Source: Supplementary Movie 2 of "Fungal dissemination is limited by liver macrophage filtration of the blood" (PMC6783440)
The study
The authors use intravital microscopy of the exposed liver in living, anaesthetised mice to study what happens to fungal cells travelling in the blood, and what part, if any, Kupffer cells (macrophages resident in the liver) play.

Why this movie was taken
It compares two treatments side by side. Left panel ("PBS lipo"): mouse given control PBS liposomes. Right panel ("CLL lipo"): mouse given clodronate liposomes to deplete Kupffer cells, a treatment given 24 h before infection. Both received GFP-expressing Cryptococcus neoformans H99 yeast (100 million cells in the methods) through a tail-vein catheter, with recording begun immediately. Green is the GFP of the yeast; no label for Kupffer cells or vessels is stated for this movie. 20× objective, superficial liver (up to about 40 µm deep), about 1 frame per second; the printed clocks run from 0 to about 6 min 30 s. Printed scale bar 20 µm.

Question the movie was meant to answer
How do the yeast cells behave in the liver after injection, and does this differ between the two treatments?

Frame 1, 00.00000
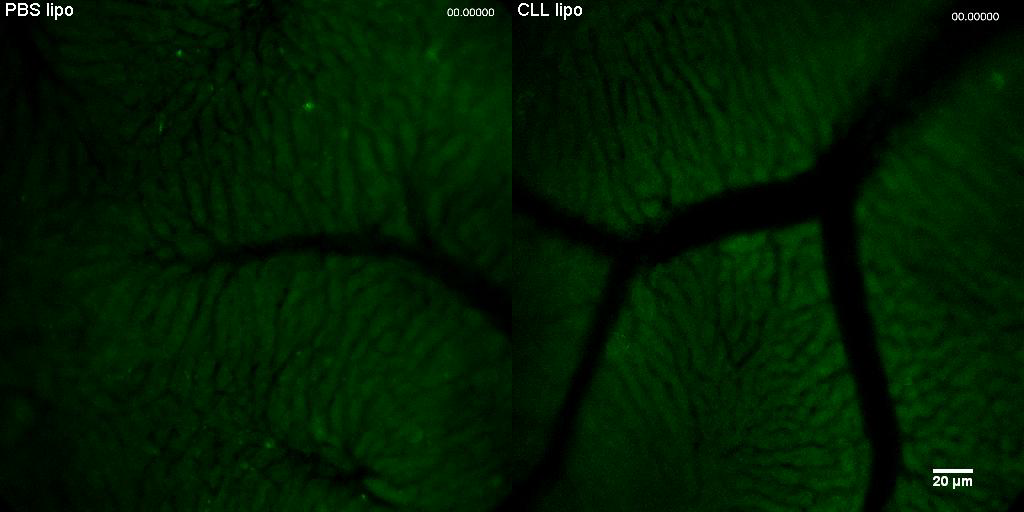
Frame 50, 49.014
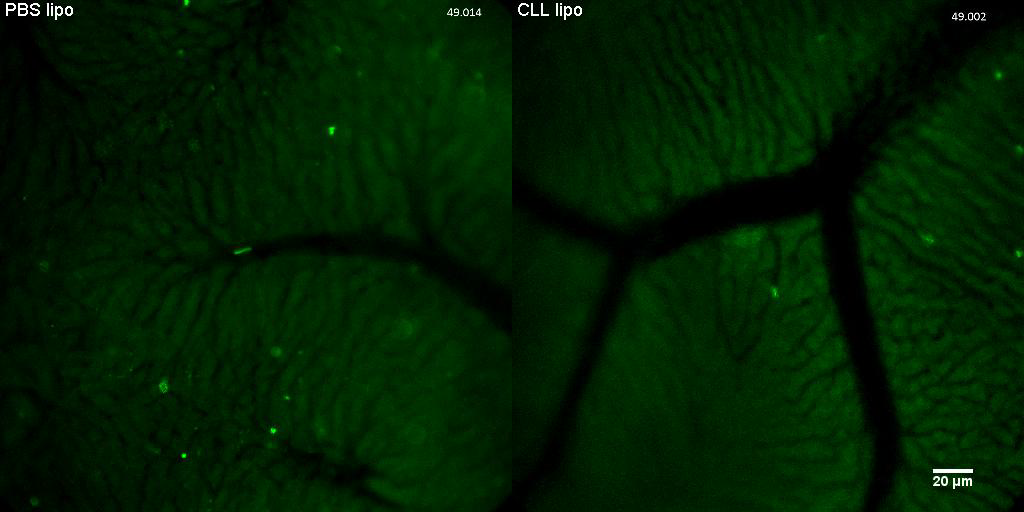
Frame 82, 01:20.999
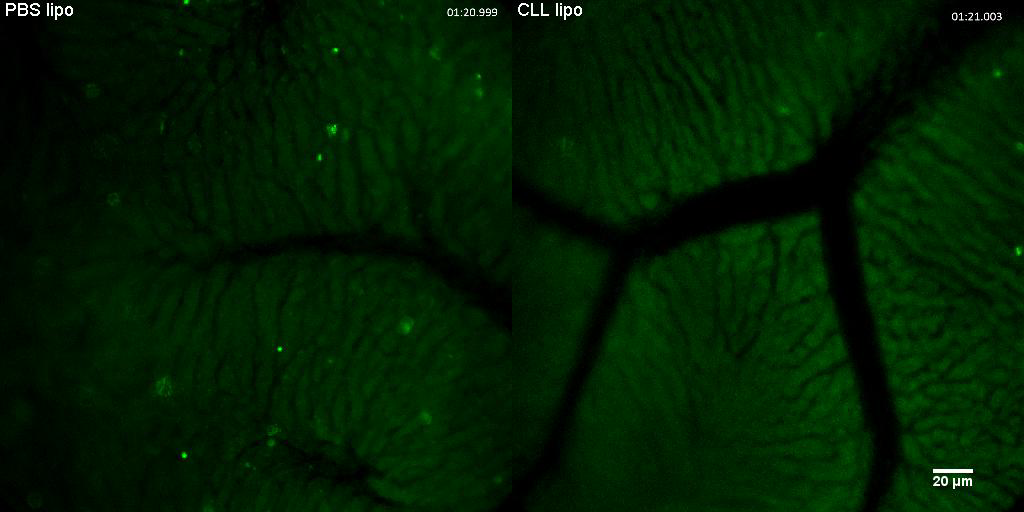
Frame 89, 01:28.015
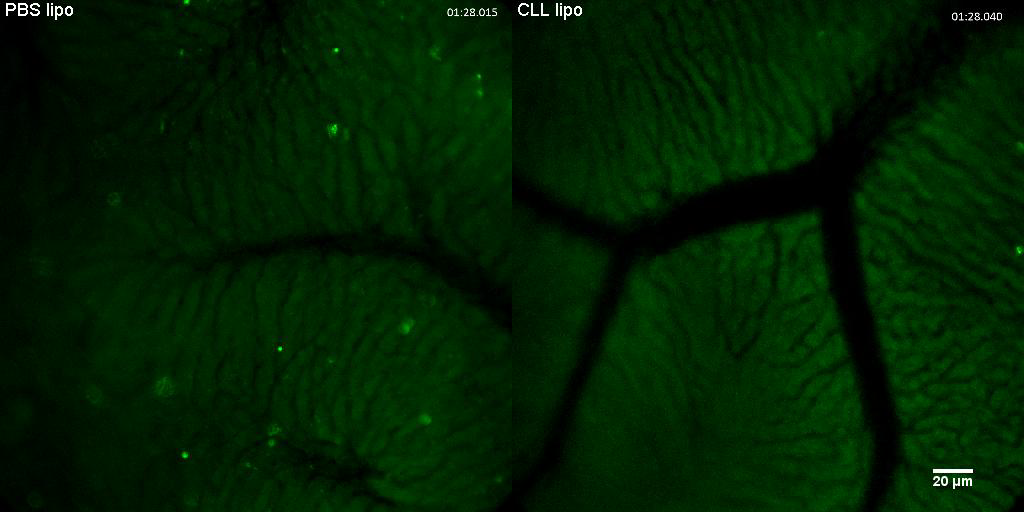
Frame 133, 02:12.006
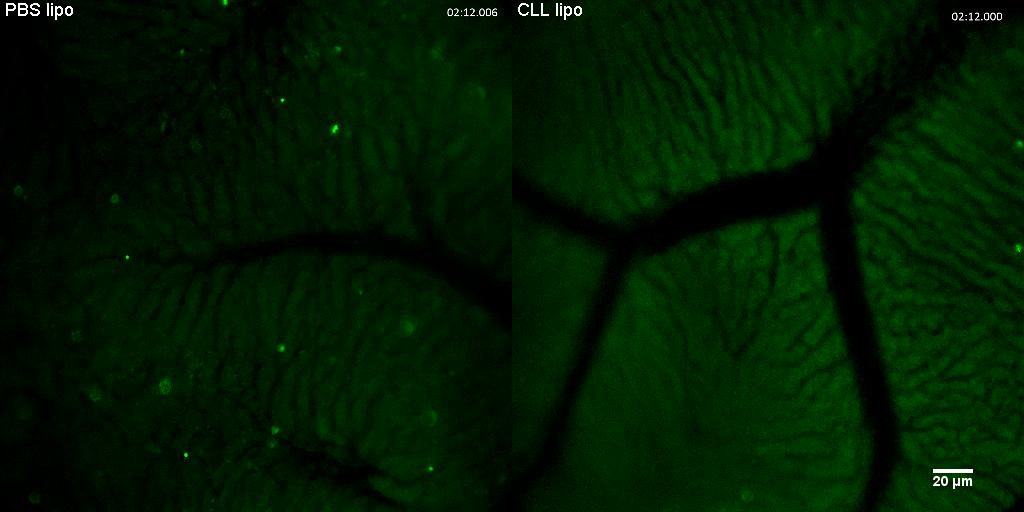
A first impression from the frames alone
Two yeast about six minutes apart seem to take nearly the same track and slow in the same short stretch. The early captive creeps through a short stretch during the first ~12 s, then steps on and lodges. From 5:41 a newcomer approaches it from upstream. By the printed bar their separation falls from roughly 31 to 22, 17 and then 13 µm at frames 346, 357, 368 and 379, after which it hardly changes. With the few-µm tissue drift removed (using the fixed captive), the newcomer rests within roughly 4 µm of where the early yeast was at frame 12. This is more specific than two yeast lying near each other: it suggests a fixed feature that slows yeast, such as a narrowing, a branch point or a resident Kupffer cell. The early captive could also be obstructing flow behind it. My positions come from contact sheets, so they are approximate, and a shared sinusoid alone would give a shared track.

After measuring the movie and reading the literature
Two trapped yeasts stop near each other
In a living mouse liver one yeast crept to a stop close to where another had paused six minutes earlier, but their recorded paths do not overlap and one such near-match in this field is about what chance would give, so a fixed slow spot is not shown.

First, what could not be tested. A fixed slow spot needs labelled vessels and Kupffer cells, depth, and dwell-site clustering over many yeast. None is available here; my clustering count failed because flickering spots were counted repeatedly. What follows concerns one pair of yeasts.

Both yeasts are there. The early one (A) sits nearly still in frames 2-8, moves downstream in frames 9-14, and then stays fixed in the tissue. The newcomer (B) enters about frame 341, halts twice, creeps, and rests from about frame 375. The first reader's separations are right at the printed bar: 31.7, 22.4, 17.4 and 13.2 um.

The coincidence is weaker than it looked. It compares B's rest with A at frame 12, when A was already moving. A's real pause is 8.7-9.4 px from B's rest, more than one yeast width. A was recorded only from about y = 105 downward and B ends at about y = 104.4, so no shared stretch was imaged. A was blurred at its pause and B sharp at rest, which suggests different depths. Against my reading, the offset is under half the sinusoid spacing of about 23 px, so one channel is possible.

How surprising is the match? The panel has 34-41 distinct pause sites. If they were placed uniformly, 0.7-1.0 pairs within 9.4 px are expected; for one named stop the chance is 4-5%. Finding one such pair by looking over the movie is therefore unremarkable.

Two other yeasts cross the zone. A sharp one passes in frames 80-83 at about 40 px per frame, 3.4 px from A's pause by interpolation. A blurred one in frames 113-118 passes 2.0 px from B's later rest, slows beside A, and leaves. They suggest that the route is not closed, but neither matches a pause in both position and focus, so they do not rule out a slowing spot.

Slow creep is uncommon: 2 of 47 long control tracks, 0 of only 4 after clodronate, 1 of 31 and 1 of 26 in the other movies, and the movie 1 case leaves the field. The paper says yeast stop suddenly without tethering, rolling or crawling, so B is one exception. Stopping at narrow places and branch points is known from brain.

The Methods give a 0.5 mm field, twice the printed bar's, so micrometre values may double.

Conclusion: two nearby captures, correctly measured, with no evidence for a fixed slowing feature; cause untested.

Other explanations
1) A fixed feature (Kupffer cell, branch, narrowing) slows yeasts. For: A and B both paused within about 9 px; D also slowed nearby for 1-2 frames, although beside A rather than at the pause site. Against: n = 2 pauses, no recorded shared stretch, chance expectation about one pair, C crossed without slowing (but in different focus from A's pause). No vessel or Kupffer label. About 20%.
2) Captive A obstructs flow so B stops behind it. For: D slowed beside A. Against: D got past and left; B stopped 26 px short; B had slowed earlier. About 10%.
3) Drift or tracking artefact. Tissue moves about 12 px but correction leaves about 1 px and B moves relative to A. About 2%.

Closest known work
PMC4969284 (opened, keyword passages) is nearest: in mouse brain C. neoformans stops suddenly in capillaries of equal or smaller diameter, often at branch points, as do similar-sized beads. Same: anatomy as the cause of stopping. Different: brain, and no successive yeasts at one site in the passages read. PMC6783440 (opened): same experiment, Kupffer cell capture, no site re-use found. PMC9022829 (opened, keyword passages): zebrafish, yeasts trap in narrow vessels and masses block blood cells; here one captive did not stop passer-by D. PMC13722319, PMC7527534: search results only, not opened. Left as new: at most one near-coincident pair and one slow creep before arrest.

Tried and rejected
Creep search before drift correction: many hits in movies 1 and 3 were tissue shifts; after it, long tracks over threshold were PBS 2 of 47, clodronate 0 of 4, movie 1 1 of 31, C3 knockout 1 of 26. The movie 1 case drifts out of the field, so not a creep into arrest; the C3 case was not checked by eye. Sequential site-use count: 29, 0, 40 and 30 pairs, far above the uniform null in three panels, but the listed pairs are mainly one fixed spot re-detected, so I do not use it for or against. First site list in a check (125) split single sites; replaced by a check. Passers-by as proof that the spot does not slow yeast: weakened in a check because of focus. Vessel overlay was too faint to assign a sinusoid.

